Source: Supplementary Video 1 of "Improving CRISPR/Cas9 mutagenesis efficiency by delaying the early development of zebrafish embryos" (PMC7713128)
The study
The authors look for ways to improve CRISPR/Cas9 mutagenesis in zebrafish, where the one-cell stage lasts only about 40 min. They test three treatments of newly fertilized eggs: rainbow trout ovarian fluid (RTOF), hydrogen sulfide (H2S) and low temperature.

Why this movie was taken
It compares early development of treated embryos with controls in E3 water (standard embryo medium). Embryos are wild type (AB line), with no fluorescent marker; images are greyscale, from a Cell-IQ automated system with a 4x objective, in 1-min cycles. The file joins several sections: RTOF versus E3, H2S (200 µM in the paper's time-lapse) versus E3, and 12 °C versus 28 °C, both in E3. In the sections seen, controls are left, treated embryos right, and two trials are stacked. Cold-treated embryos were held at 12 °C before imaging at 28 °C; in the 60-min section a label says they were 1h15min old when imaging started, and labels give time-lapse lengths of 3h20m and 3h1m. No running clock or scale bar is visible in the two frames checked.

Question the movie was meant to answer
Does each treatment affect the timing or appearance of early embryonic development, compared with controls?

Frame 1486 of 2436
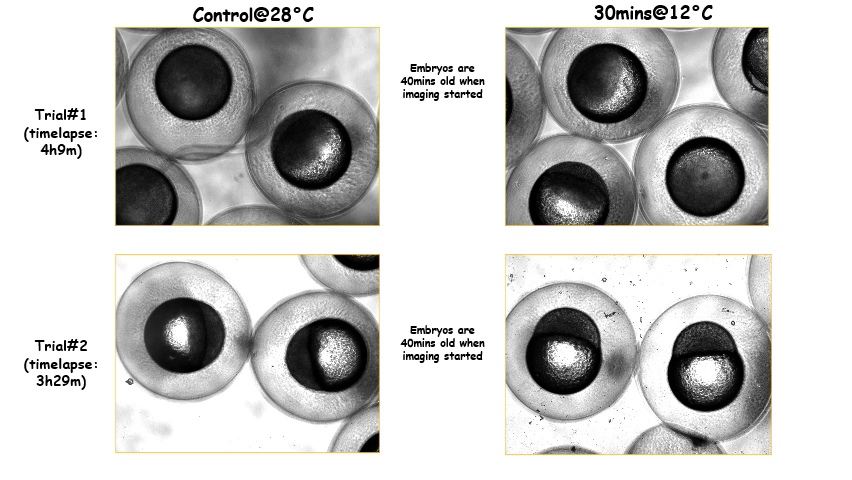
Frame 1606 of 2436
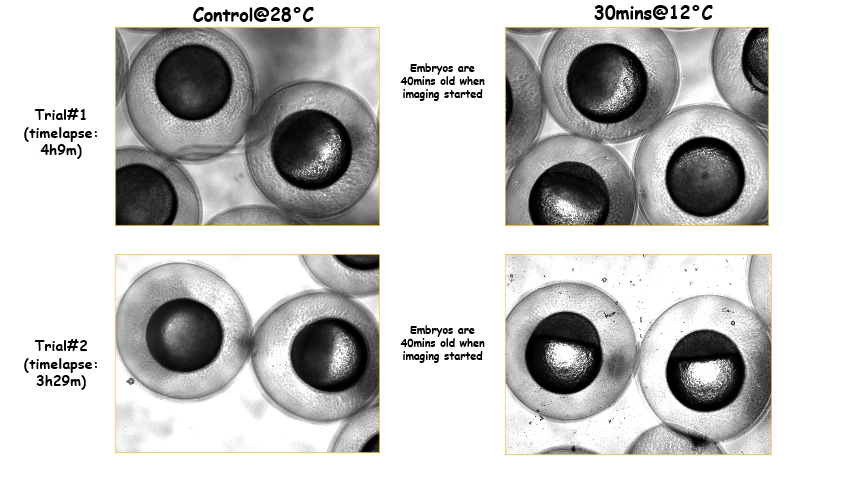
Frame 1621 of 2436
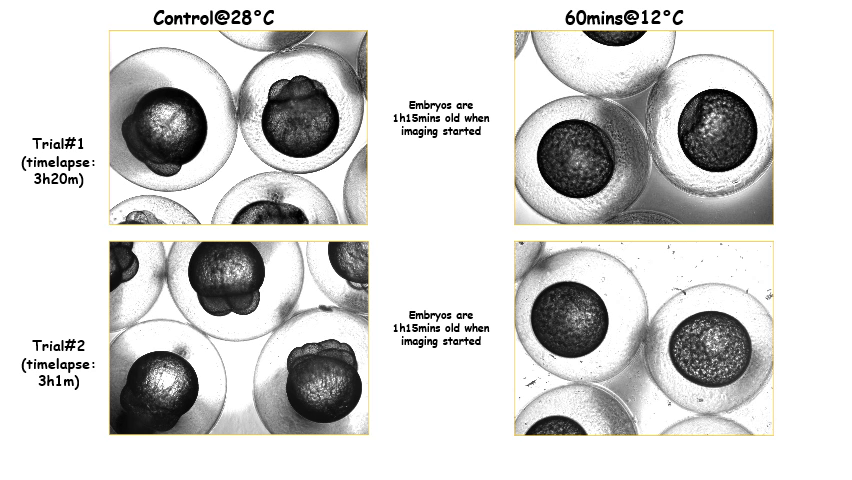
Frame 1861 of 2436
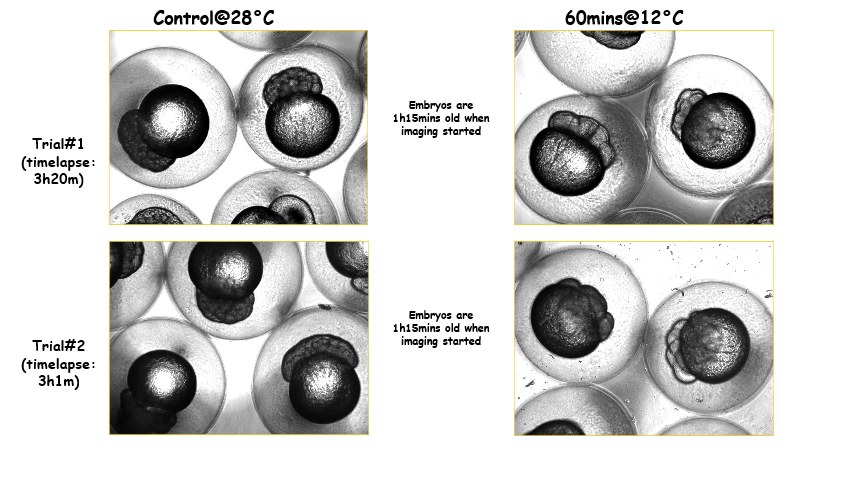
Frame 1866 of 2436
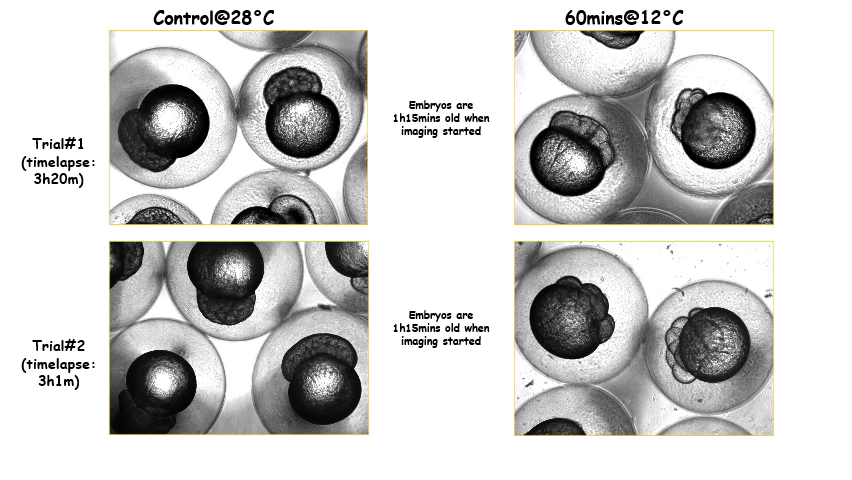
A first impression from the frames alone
First cleavage appears to count warm minutes only, with little progress at 12 °C. Seen: eggs held 30 or 60 min are uncleaved at imaging start and then cleave at 28 °C. Inference from labelled durations and even playback: one egg per 60-min trial furrows after about 41-43 total warm minutes, close to the usual first cycle of about 40 min. This is more than general slowing: a doubled hold adds nearly its whole length to the one-cell window. Whether the oscillator itself stops or one checkpoint-like step halts is unknown.

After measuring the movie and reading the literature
Chilled zebrafish eggs delay first division, already reported
Zebrafish eggs kept at 12 °C for 30 or 60 minutes divide later by roughly the time they spent in the cold, which the source paper itself states and plots, and the movie cannot tell a full stop of the cell clock from strong slowing.

Tests that decide between a stopped and a slowed cell clock (timestamped holds of several lengths, a temperature record, a Cdk1 or nuclear reporter) cannot be run on this movie. What follows is limited to 9 well-framed cold-held eggs in 4 panels.

Zebrafish eggs normally cleave first at about 40 min. Here 9 of 9 eggs held at 12 °C are uncleaved when imaging at 28 °C starts, and all later cleave. That part is confirmed.

The claim that only warm minutes count is weaker. There is no clock, and playback differs between panels, from 2.28 to 4.50 frames per minute by the labels, with loops and jumps. First furrows are readable in 7 of 9 eggs. Warm time to furrow is near 40 min in 4 of 7 (about 38, 41, 38-43, 36-38), early in 2 (29-32) and late in 1 (48-50). Cleavage intervals support the clock in 60-min trial 1 (15 min per cycle) but not in 60-min trial 2 (11.5 min), where recalibration moves 41 to about 49. Behind their own controls, treated eggs lag by about 55 min in 60-min trial 1, about 28 min in 30-min trial 2 and about 20-30 min in 30-min trial 1. The fourth panel could not be scored. Each lag rests on one or two eggs per side, and one H2S egg without any cold lags by about 13 min.

These lags fit two accounts. Published activation energies, extrapolated to 12 °C, leave 16-22% of the 28 °C rate and predict delays of 23-25 and 47-51 min. A full stop predicts 30 and 60. The movie does not separate them. The two early eggs lean towards residual progress; the paper's means lean towards a stop. 'More than general slowing' is not shown, because doubling the hold nearly doubles the delay in both. A checkpoint-like halt has no support, and these cycles are described as lacking checkpoints.

The source paper already reports the finding: 35, 68 and 95 min for control, 30 and 60 min, plotted in Fig. 3d, with the statement that the delay 'equaled with the time of cold treatment'. Its 5-min gap between divisions 1 and 2 does not match the movie, so its criterion for the first division is unclear. A low-temperature limit to the oscillator is also already argued (PMC12394406).

Verdict: a real delay, already the paper's own result. Cause and mechanism are untested.

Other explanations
1. Full oscillator arrest, about 30%. For: the paper's delays equal or exceed the hold; PMC12394406 argues for cyclin imbalance below a critical temperature. Against: two early eggs in 30T1; 60T1 lag about 55 rather than 60 min, though within error.
2. Checkpoint-like halt, under 5%. Nothing visible supports it; PMC12394406 describes these cycles as lacking checkpoints. Not tested here.
3. Playback artefact. Cannot make the lag within a panel pair, but changes minutes: 60T2 41 to 49, 30T1 early eggs 29-32 to 26-28. The 'about 40 warm minutes' match is partly clock-dependent.
4. Fertilization-time or clutch differences. Eggs within a panel differ by about 9-13 min (30T1, 30T2), and one H2S egg lags by about 13 min without cold. Too small for 55 min, but a sizeable part of a 20-30 min lag in two-egg panels.
5. Slow dish cooling/rewarming: would shorten the true cold time; not measurable.

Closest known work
Nearest: PMC7713128 (source, opened): the same embryos and the same claim, delay equal to hold. Nothing is left as new in the observation; only arrest versus slowing is unaddressed there.
PMC12394406 (opened): zebrafish and other early cycles versus temperature, Q10 about 2.8, low-temperature limit argument; differs in measuring cleavage periods across temperatures, not a cold pulse. I did not see its zebrafish lower limit as a number.
PMC4542340 (opened): just-fertilized zebrafish eggs at 1-10 °C for 30 min; scores cleavage rate, survival and ploidy, not timing.
PMC11520957 (opened): Xenopus culture temperature and gene disruption; no cold pulse.
PMC8377445 (listing only): Arrhenius scaling of frog and fly embryogenesis.

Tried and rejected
Automated timing by dark-area oscillation and motion: failed in controls too, with regular video-compression pulses about every 32 frames, so its null result counts for nothing. One frames-per-minute clock for the file: rejected (2.28-4.50). H2S as a clean negative: rejected after a closer look, one egg lags by about 13 min. A 60T2 lag in cycles: tried, control stages unreadable. Checkpoint reading: no marker to test it.

